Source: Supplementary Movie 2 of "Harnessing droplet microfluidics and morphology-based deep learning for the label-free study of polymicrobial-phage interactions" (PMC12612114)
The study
The authors trap bacteria in shallow water-in-oil droplets (about 60 µm across, 6 µm high, about 11 pl), image them in brightfield Z-stacks, and use a deep learning detector to identify and count two species by shape, with or without a phage.

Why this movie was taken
It is a co-culture of rod-shaped Pseudomonas aeruginosa PA14 ΔflgK (PA, a low-motility mutant) and round Staphylococcus aureus MSSA476 (SA) in LB at 37 °C, without phage. Cells are unlabelled; dots are software detections, green for PA and red for SA. Counts combine all Z-slices, so dots need not match cells visible in the displayed image; detections can be missed or false, especially near the droplet edge. Left: droplet in its circular trap, with printed time and counts. Right: counts against time (black total, green PA, red SA); the count axis rescales. 59 frames, 0 to 193.2 min, about 3.3 min apart if evenly spaced. 40x objective; no scale bar.

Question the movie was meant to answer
How do the numbers of each species change over time when they share a droplet?

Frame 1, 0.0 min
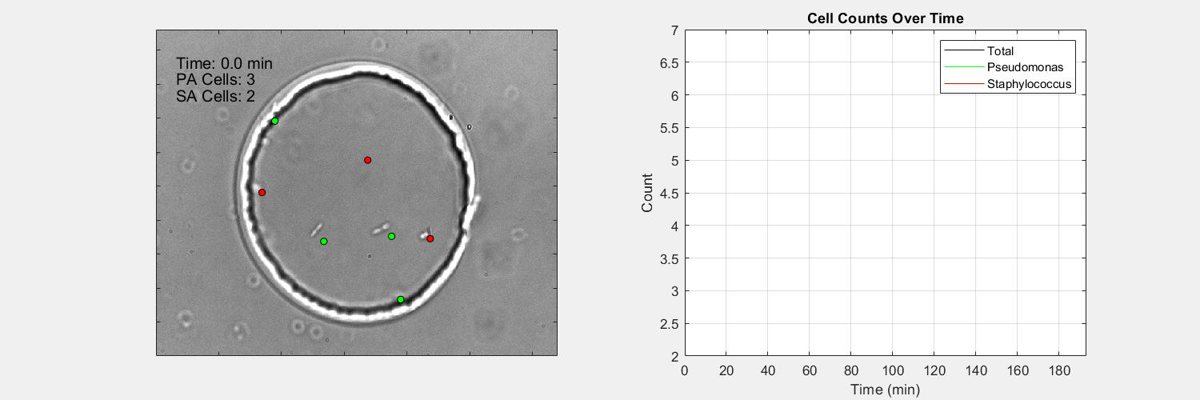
Two bacterial species have been sealed together in about 11 pl of LB, so they share one small supply of nutrients and everything they secrete. *Pseudomonas aeruginosa* is a rod that elongates and splits across its middle; without FlgK, which joins the flagellar hook to its filament, it should swim poorly. *Staphylococcus aureus* is a coccus that divides in successive planes, and its daughters often stay attached in clusters. In other co-cultures, *P. aeruginosa* suppresses *S. aureus* with respiratory inhibitors such as HQNO, the LasA protease and competition for iron, mostly at high density. With no phage present, the counts will show how each species fares, but not by themselves why.

The population is at its founding stage, with only a handful of cells and no count history yet. Two slender rods lie apart in the open medium, one perhaps already constricting, and a compact bright body near one side is probably *S. aureus*. The printed counts are 3 PA and 2 SA, yet four PA and three SA detections are marked, some at the droplet edge, so the starting ratio is uncertain. Even five cells here equal roughly 4–5 × 10⁸ per ml, so a few doublings would make this a dense culture. Growth cannot be judged from one frame.

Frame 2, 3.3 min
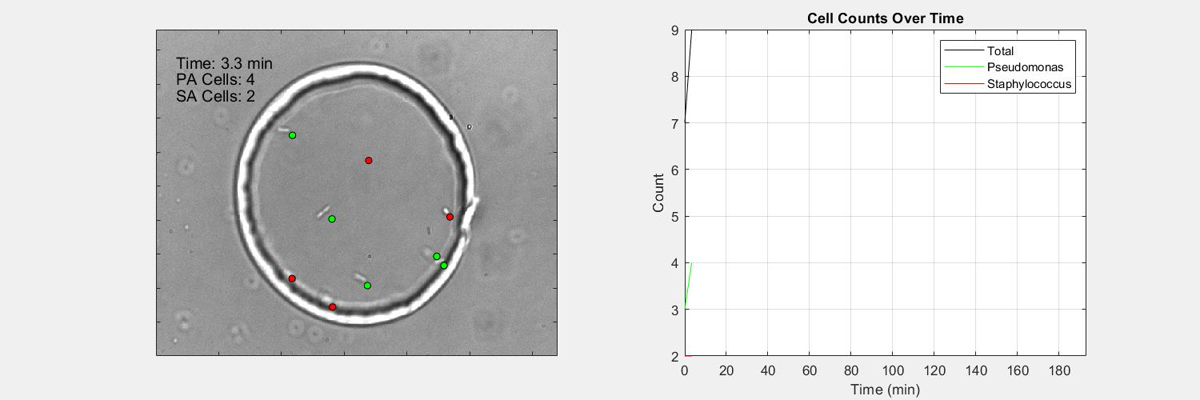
The cells are being reshuffled through the droplet faster than they can multiply. The compact *S. aureus* body has shifted roughly 9 µm toward the edge, taking the droplet as about 60 µm across. This species has no flagella, and Brownian motion in a shallow liquid layer can carry a cell that far in about 200 s, perhaps helped by slight flow. The same drift could explain the displaced *P. aeruginosa* rods, so their movement is not evidence of swimming. One rod seems to have stayed nearby with a similar orientation, while others now lie near the edge.

The printed PA count rises from 3 to 4 and SA stays at 2. The possibly constricting rod may have separated, but its daughters cannot be traced, and 3.3 min is only a small part of a generation (*P. aeruginosa* usually takes 25–30 min or more in rich medium). Better detection of cells already present is as likely. The total curve, rising from 7 to 9, matches the marked detections, not the printed counts. The SA mark near the centre stays put over a faint speck in the optics, so it is not a cell, and the true number of *S. aureus* detections is one lower than marked.

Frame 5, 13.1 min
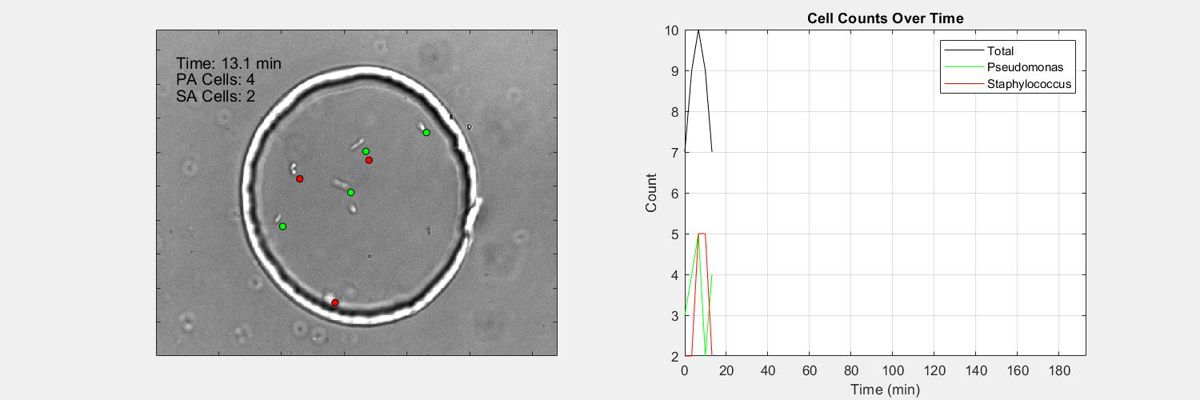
The founding population has probably not changed in size, and the cells are still tumbling and drifting through the liquid. Printed PA goes from 4 to 5, 2 and back to 4, while SA goes from 2 to 5, 5 and back to 2. Neither species can multiply and vanish at that rate, and no lysis is visible, so these swings are not births or deaths.

A likely cause is cell orientation. The droplet is about 6 µm deep, enough for a short *P. aeruginosa* rod to tip on end and look like a bright coccus. That would explain why PA was lowest while SA was high and several round bodies appeared, though missed cells must also contribute: a short, bright body beside a central rod is now unmarked.

The two-lobed body is probably an *S. aureus* pair, but whether it has just divided cannot be traced. Bright material at one edge stays put, perhaps a cluster held there. Some SA marks are not cells at all: the central one is again the optical speck, and at 6.6 min another sat outside the droplet.

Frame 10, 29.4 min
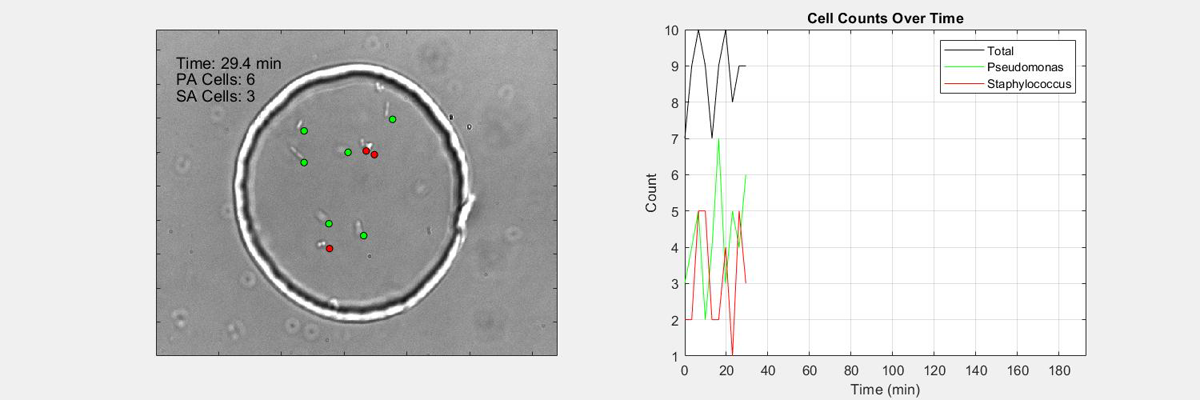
*P. aeruginosa* is probably growing, and a few cells may have completed a first division, but the population has not clearly expanded. About five likely rods were visible before, and six are now marked, well apart, with an unmarked blurred body that could be another cell at a different depth. That gain is within the noise: printed PA ran 4, 7, 3, 5, 4, 6, and total detections stayed at 7–10. A first division after about half an hour would be plausible for cells with little lag.

*S. aureus* appears as small multi-lobed groups, as expected when daughters stay attached. Two such groups lay side by side at 19.7 min and a more compact one was there at 26.1 min, so they may have met and briefly stuck, rather than divided. The detector placed three marks on that one group, so the SA swing from 1 to 5 partly reflects how its lobes were resolved. Neither species visibly lyses, and no inhibition of *S. aureus* can be inferred yet.

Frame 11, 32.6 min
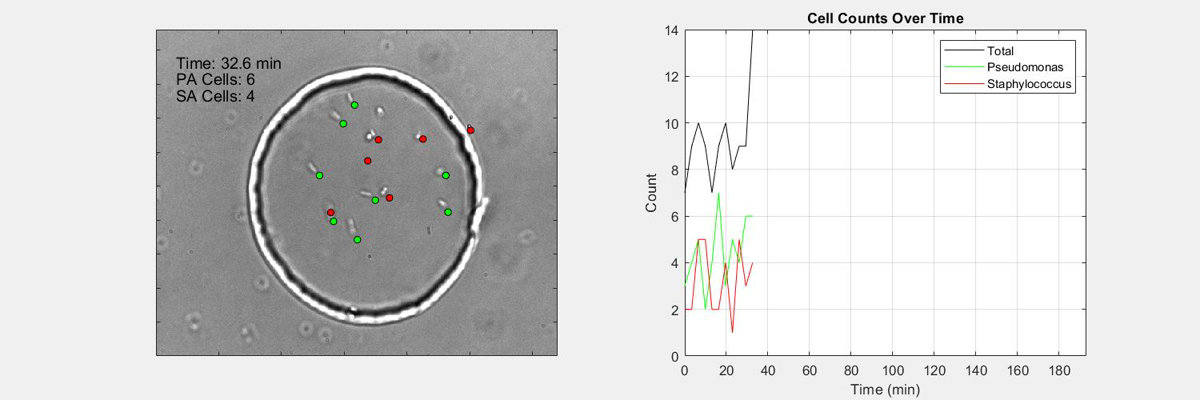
*P. aeruginosa* has probably begun its first round of division. Eight rods are now marked, against six before, and another likely rod is unmarked. Two lie close together near the upper edge, as recently separated sisters might, and a lower rod looks long and perhaps constricted. Their lineage cannot be traced, because drift reshuffles the cells between frames, so an encounter or a cell coming into view could explain either pair.

Total detections jump from 9 to 14, the first value above the earlier 7–10 range. Growth alone is an unlikely cause: five new cells in 3.3 min would need nearly synchronous divisions. At least two of the six SA marks are doubtful, one on the droplet rim and one with no visible cell beneath it. *S. aureus* still forms small compact groups, now more dispersed, without clear growth or lysis. Printed PA stays at 6 and SA goes from 3 to 4, so one or two more frames must confirm the rise.

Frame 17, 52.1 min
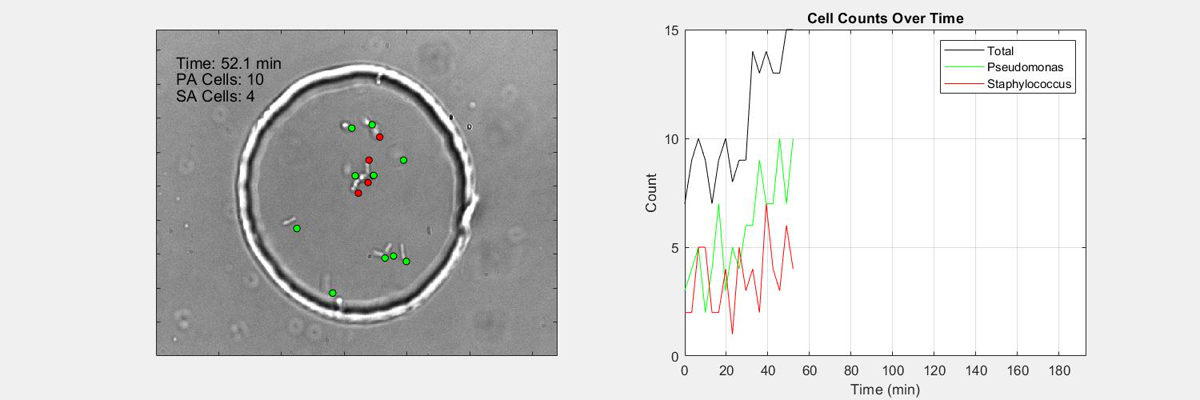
*P. aeruginosa* has very likely completed about one round of division. The rise in total detections, left open earlier, has held at 13–15, and printed PA now runs 7–10 (averaging about 8) where it averaged 4–5 before. Individual births cannot be traced. Two rods close together low in the droplet at 45.6 min, and three there now, could be recent daughters or chance neighbours. The sharp step at 32.6 min was probably a mix of division and better detection.

*S. aureus* is persisting and may be growing more slowly. Its count swings between 2 and 7, averaging about 4 against 3 earlier, which is too noisy to call. Some groups show three or more lobes, as attached daughters would, but groups also meet and separate. PA often peaks when SA dips, so some swings probably reflect misclassified cells rather than competition.

One *S. aureus* group now lies among rods near the centre. It remains bright and intact, with no visible lysis.

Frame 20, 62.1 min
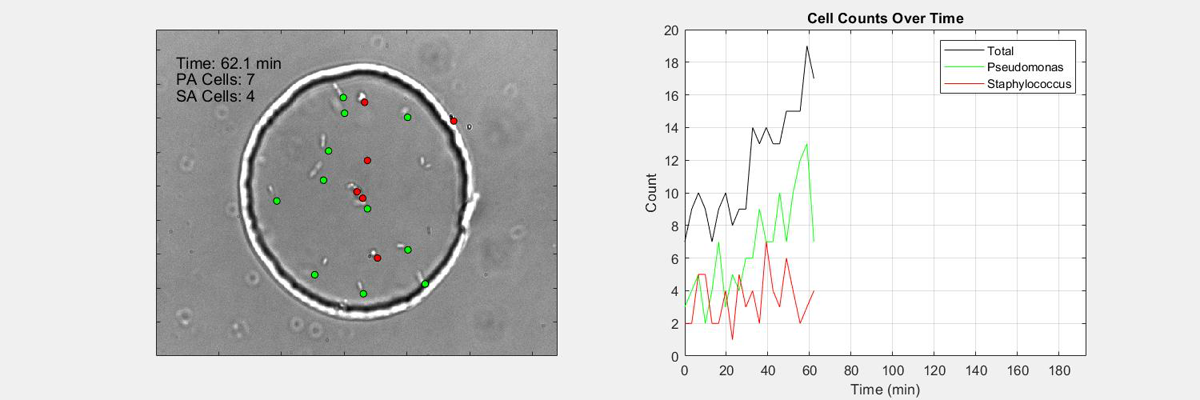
*P. aeruginosa* is probably entering its second round of division. The counts so far fit a doubling time of roughly 35–40 min, with a wide error, as expected for fast growth in rich LB. Printed PA climbs from 10 to 12 to 13, and rods are now scattered through the droplet, some close enough to be recent sisters. The final fall to 7 is not a die-off: 11 PA detections are still marked, at least one likely cell or pair near the side is unmarked, and no rod visibly lyses. Total detections go from 15 to 19 and then 17, still above the earlier plateau.

*S. aureus* is probably dividing with its daughters still attached, which the counts barely register. SA reads 4, 2, 3 and 4, yet at 58.8 min one group near the centre is a straight chain of about four cocci, and two groups at the upper edge have about three lobes each with one mark apiece. Neither loss nor inhibition is evident. Two of the six marks now shown, the central one and one at the trap wall, lie on optical specks rather than cells.

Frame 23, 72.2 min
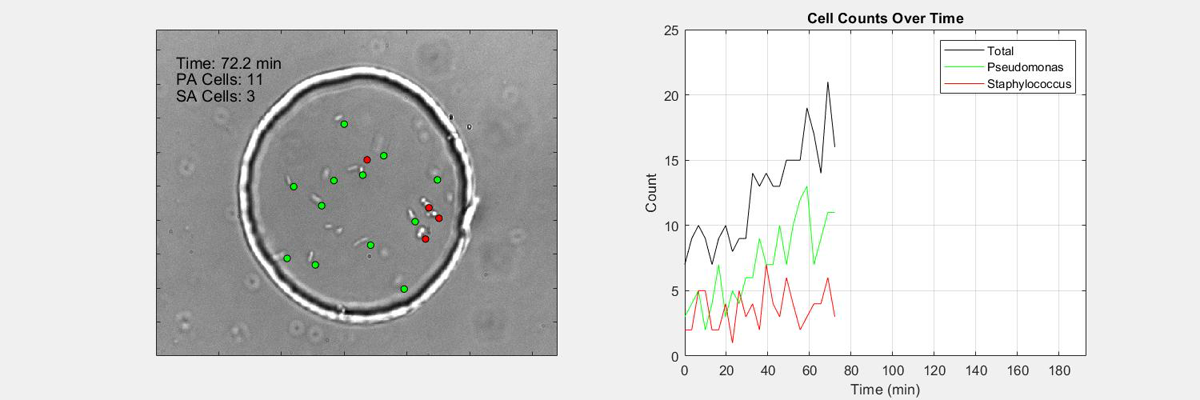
*P. aeruginosa* is probably still working through its second round of division, with its cells no longer in step. Printed PA recovers from 7 to 9, then holds at 11, and 12 rods are now marked through the droplet, with at least one likely rod or pair unmarked. The gain remains modest: total detections fell to 14, back within the earlier plateau, then reached 21 and ended at 16. Those swings are too fast for births and deaths, and no lysis is visible.

*S. aureus* is probably growing inside its groups, where the count hardly registers it. At 68.8 min about 15 lobes can be made out in five groups, one of them with six or seven, against about eight lobes around 30 min, yet most groups carried only one or two marks and SA read 6. Collisions can join groups, but they cannot add to the number of lobes in the whole droplet, so division is the better explanation, although cells outside the focal plane make the lobe count rough. The groups now lie close together near one side. The fall in SA from 6 to 3 is therefore more likely crowding and missed lobes than loss, and nothing yet shows inhibition by *P. aeruginosa*.

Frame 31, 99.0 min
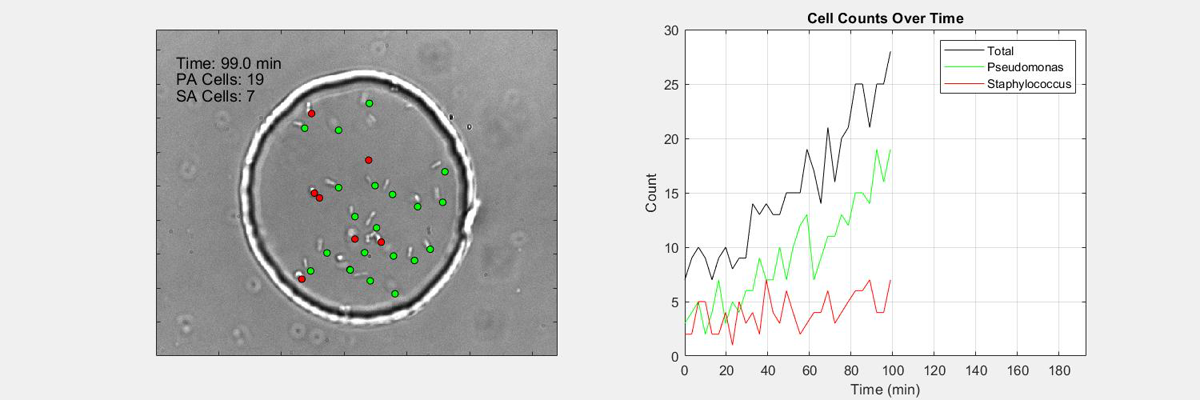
*P. aeruginosa* is multiplying steadily and has nearly completed its second doubling since the start. Printed PA climbs from 11 through 15 to 14–19, ending at 19, and about 20 rods are marked through the droplet. This rise exceeds the flicker between frames. Two doublings, from about 4–5 early on to 16–19, over roughly 80 min suggest about 40 min per doubling.

*S. aureus* keeps its growth in attached groups, so the counts understate it. SA averages about 5 in this interval, against 4 before, and swings between 4 and 7, with the central mark adding a false detection. At 75.4 and 85.5 min one group lies straight as a chain of about five or six cocci, roughly 6 µm long, and by 92.3 min a compact group of similar size sits among rods, still intact, near smaller ones. The groups crowded near one side have dispersed again, so much of that crowding was encounter.

Printed PA alone now equals about 1.7 × 10⁹ per ml, dense enough that quorum-regulated inhibitors could be accumulating. The widening gap so far needs only faster *P. aeruginosa* growth and undercounted *S. aureus* clusters.

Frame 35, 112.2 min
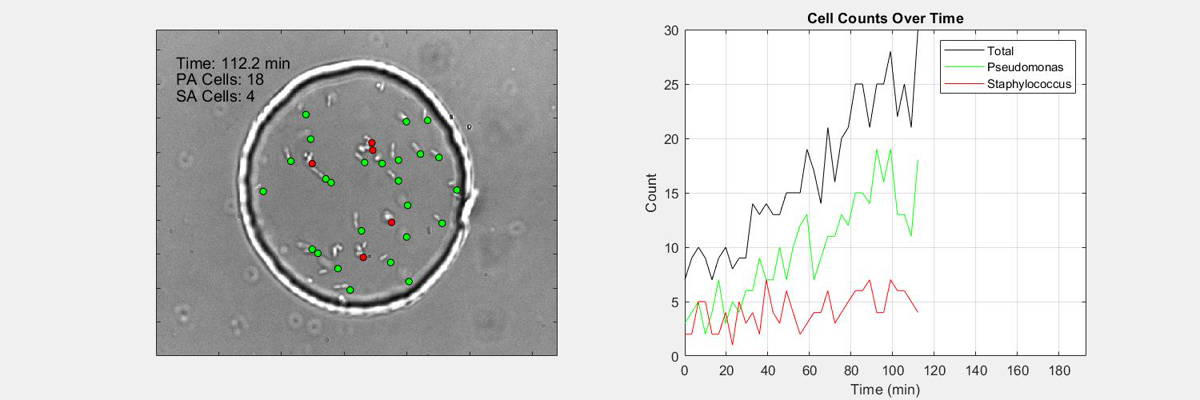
*P. aeruginosa* is probably still multiplying at about its earlier pace, although its printed count dips from 19 to 13, 13 and 11 before returning to 18. Several clear rods went unmarked during the dip. A real die-off followed by seven births in 3.3 min is not plausible, and no rod visibly lyses. Tipped or out-of-plane cells probably explain much of it. Now 25 PA marks are shown and total detections reach 30, the highest yet, which fits roughly 40 min per doubling. Two rods aligned end to end beside an *S. aureus* group carry one mark each, as expected just before or after separation, though a chance meeting is possible.

*S. aureus* falls from 7 to 4 in the count while its cells have probably increased. About six bright groups are now visible, most with three or more lobes, making close to twenty lobes in all; some carry only one or two marks, and at least one has none. That is more than the roughly fifteen at 68.8 min, so the count reports groups rather than cells, and killing is not supported. Inhibition that slows division without lysis remains possible.

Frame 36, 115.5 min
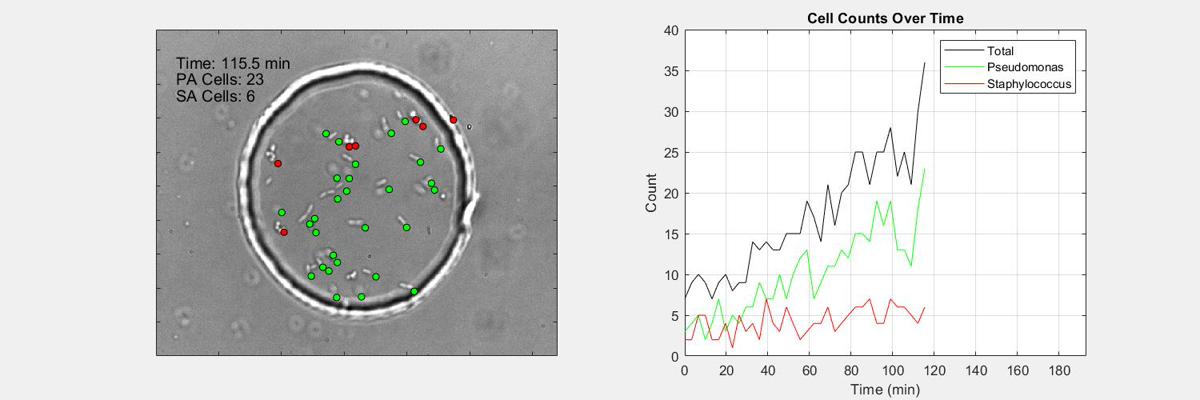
*P. aeruginosa* is probably well into its third doubling, and the earlier dip in its count now looks clearly like missed cells. Printed PA rises from 18 to 23, a new high, and 29 rods are marked against 25. At 40 min per doubling, 25 cells should produce only one or two births in 3.3 min, so part of the step is better detection. The longer trend is sounder: four PA marks at the start and 29 now make nearly three doublings in 115 min, again about 40 min each, with no sign yet that nutrients are limiting. Rods lie in loose groups, notably low in the droplet and near the centre. These could be recent sisters that have not drifted apart, or chance neighbours.

*S. aureus* shows no change that 3.3 min would reveal. SA returns from 4 to 6, but one of seven marks lies on a speck at the trap wall, and the groups still hold about three to five lobes each under one or two marks, with one group unmarked. They remain intact, some close to rods, so killing is still not evident.

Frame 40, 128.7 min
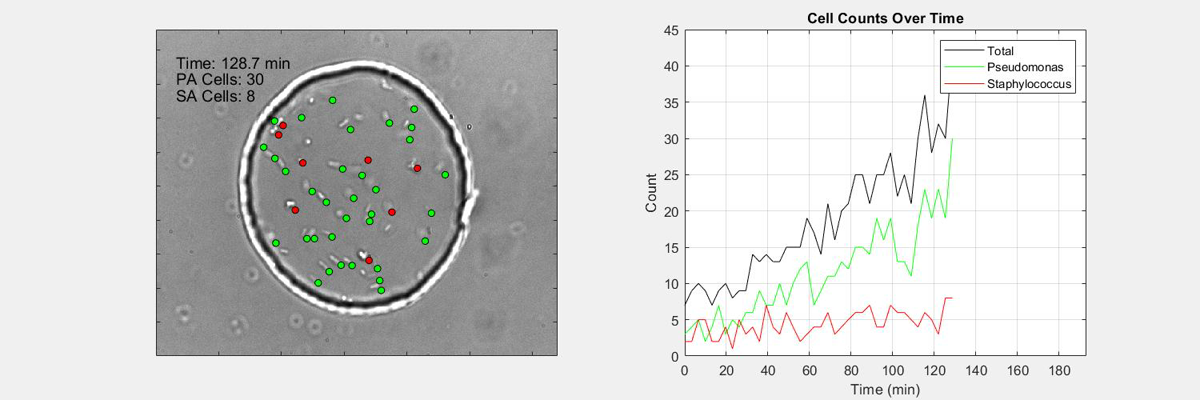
*P. aeruginosa* has probably completed about its third doubling and is still growing at close to its earlier pace. Printed PA goes 23, 19, 23, 19 and then 30, and 34 rods are now marked against 29 at the start of the interval. Eleven births in 3.3 min is not plausible, so the last jump is mostly recovery of missed cells. The longer trend, from four marked cells to 34 in 129 min, gives slightly over 40 min per doubling. Printed PA alone now equals about 2.7 × 10⁹ per ml, yet the counts show no clear slowing from nutrient or oxygen shortage.

*S. aureus* reaches 8 in the last two frames, its highest count, but it was 3 just before. The false mark over the central optical speck is back at 118.8 min and now. Bright, lobed groups remain intact near the upper edge and low among the rods. *S. aureus* is therefore persisting and probably growing. *P. aeruginosa* outnumbers it roughly four to one by detections, but by less in cells, because a group of several cocci is often counted as one or two.

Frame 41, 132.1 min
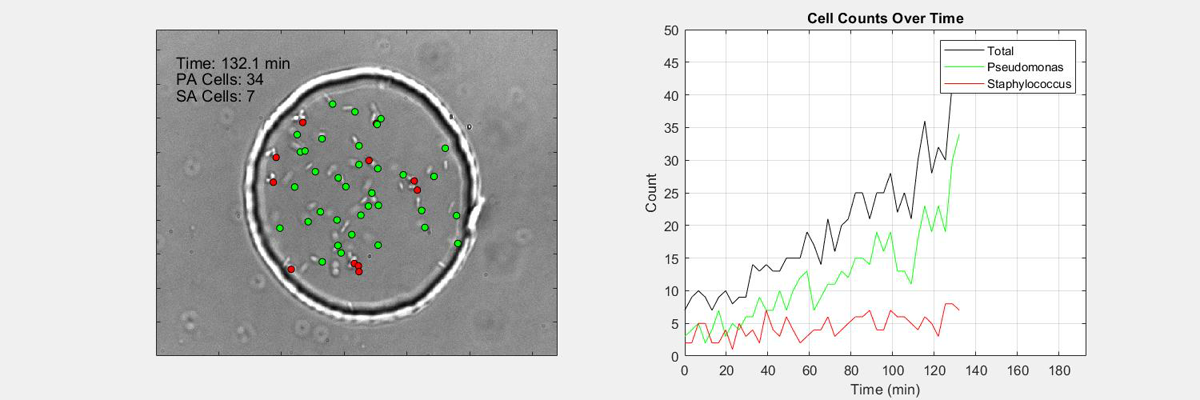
*P. aeruginosa* has held its gain and is still multiplying, so the jump to 30 was mostly real cells rather than a passing detection error. Printed PA rises to 34, with 35 rods marked against 34 before. One or two births are expected in 3.3 min at about 40 min per doubling. Several likely cells remain unmarked, including rods near the edge and a blurred two-lobed body low in the droplet, so the true number is probably higher. Nutrients are not yet clearly limiting.

*S. aureus* persists as bright, lobed clusters, several now along one side and one low among the rods. SA falls only from 8 to 7, while about ten marks are visible, three of them on the low cluster, which carried one before. The detector is splitting lobes differently, so neither loss nor growth is shown.

The whole trap has moved about 2 µm under the objective since the last frame, along with the debris outside it, yet the central SA mark stayed where it was. That confirms a fault in the optics rather than a cell stuck in the droplet or a feature of the chip.

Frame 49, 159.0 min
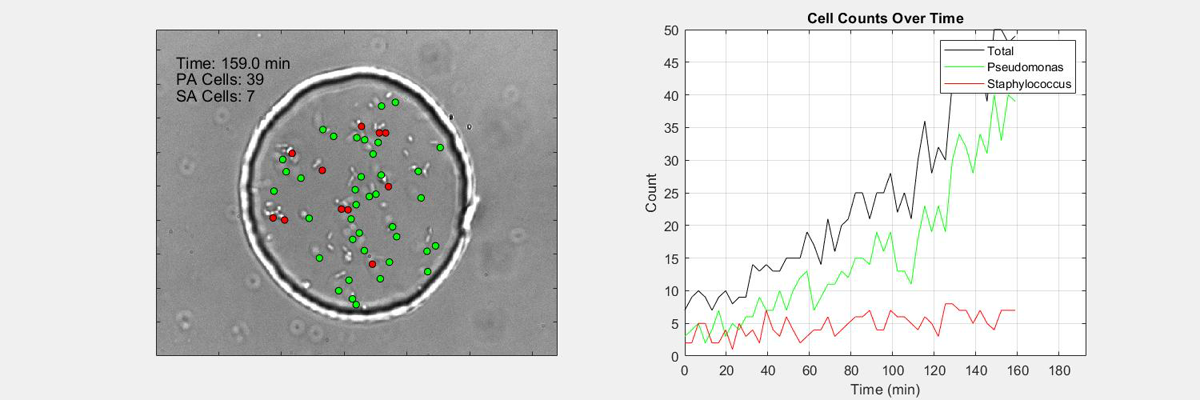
*P. aeruginosa* is still increasing, but its apparent growth has fallen behind its earlier pace. Printed PA mostly ran at 31–34 until 145.4 min, then reached 39–40 in several later frames. At about 40 min per doubling, 34 should have become about 54 by now. Nutrient or oxygen depletion is plausible, as 39 cells equal about 3.5 × 10⁹ per ml, and LB cultures commonly slow well below that density. Missed cells are an equally serious explanation: many pale rods are unmarked, and crowding stacks cells at different depths. Nutrient sufficiency is therefore less secure than I suggested, but slowing is not proven.

*S. aureus* persists and probably grows within its clusters. SA dips to 4 and returns to 7, while multi-lobed groups, including a large central one at 142.1 min and one near the side now, carry only about two marks each. Collisions could also build such groups. They remain bright and intact beside rods, so killing is not evident, though inhibited division remains possible.

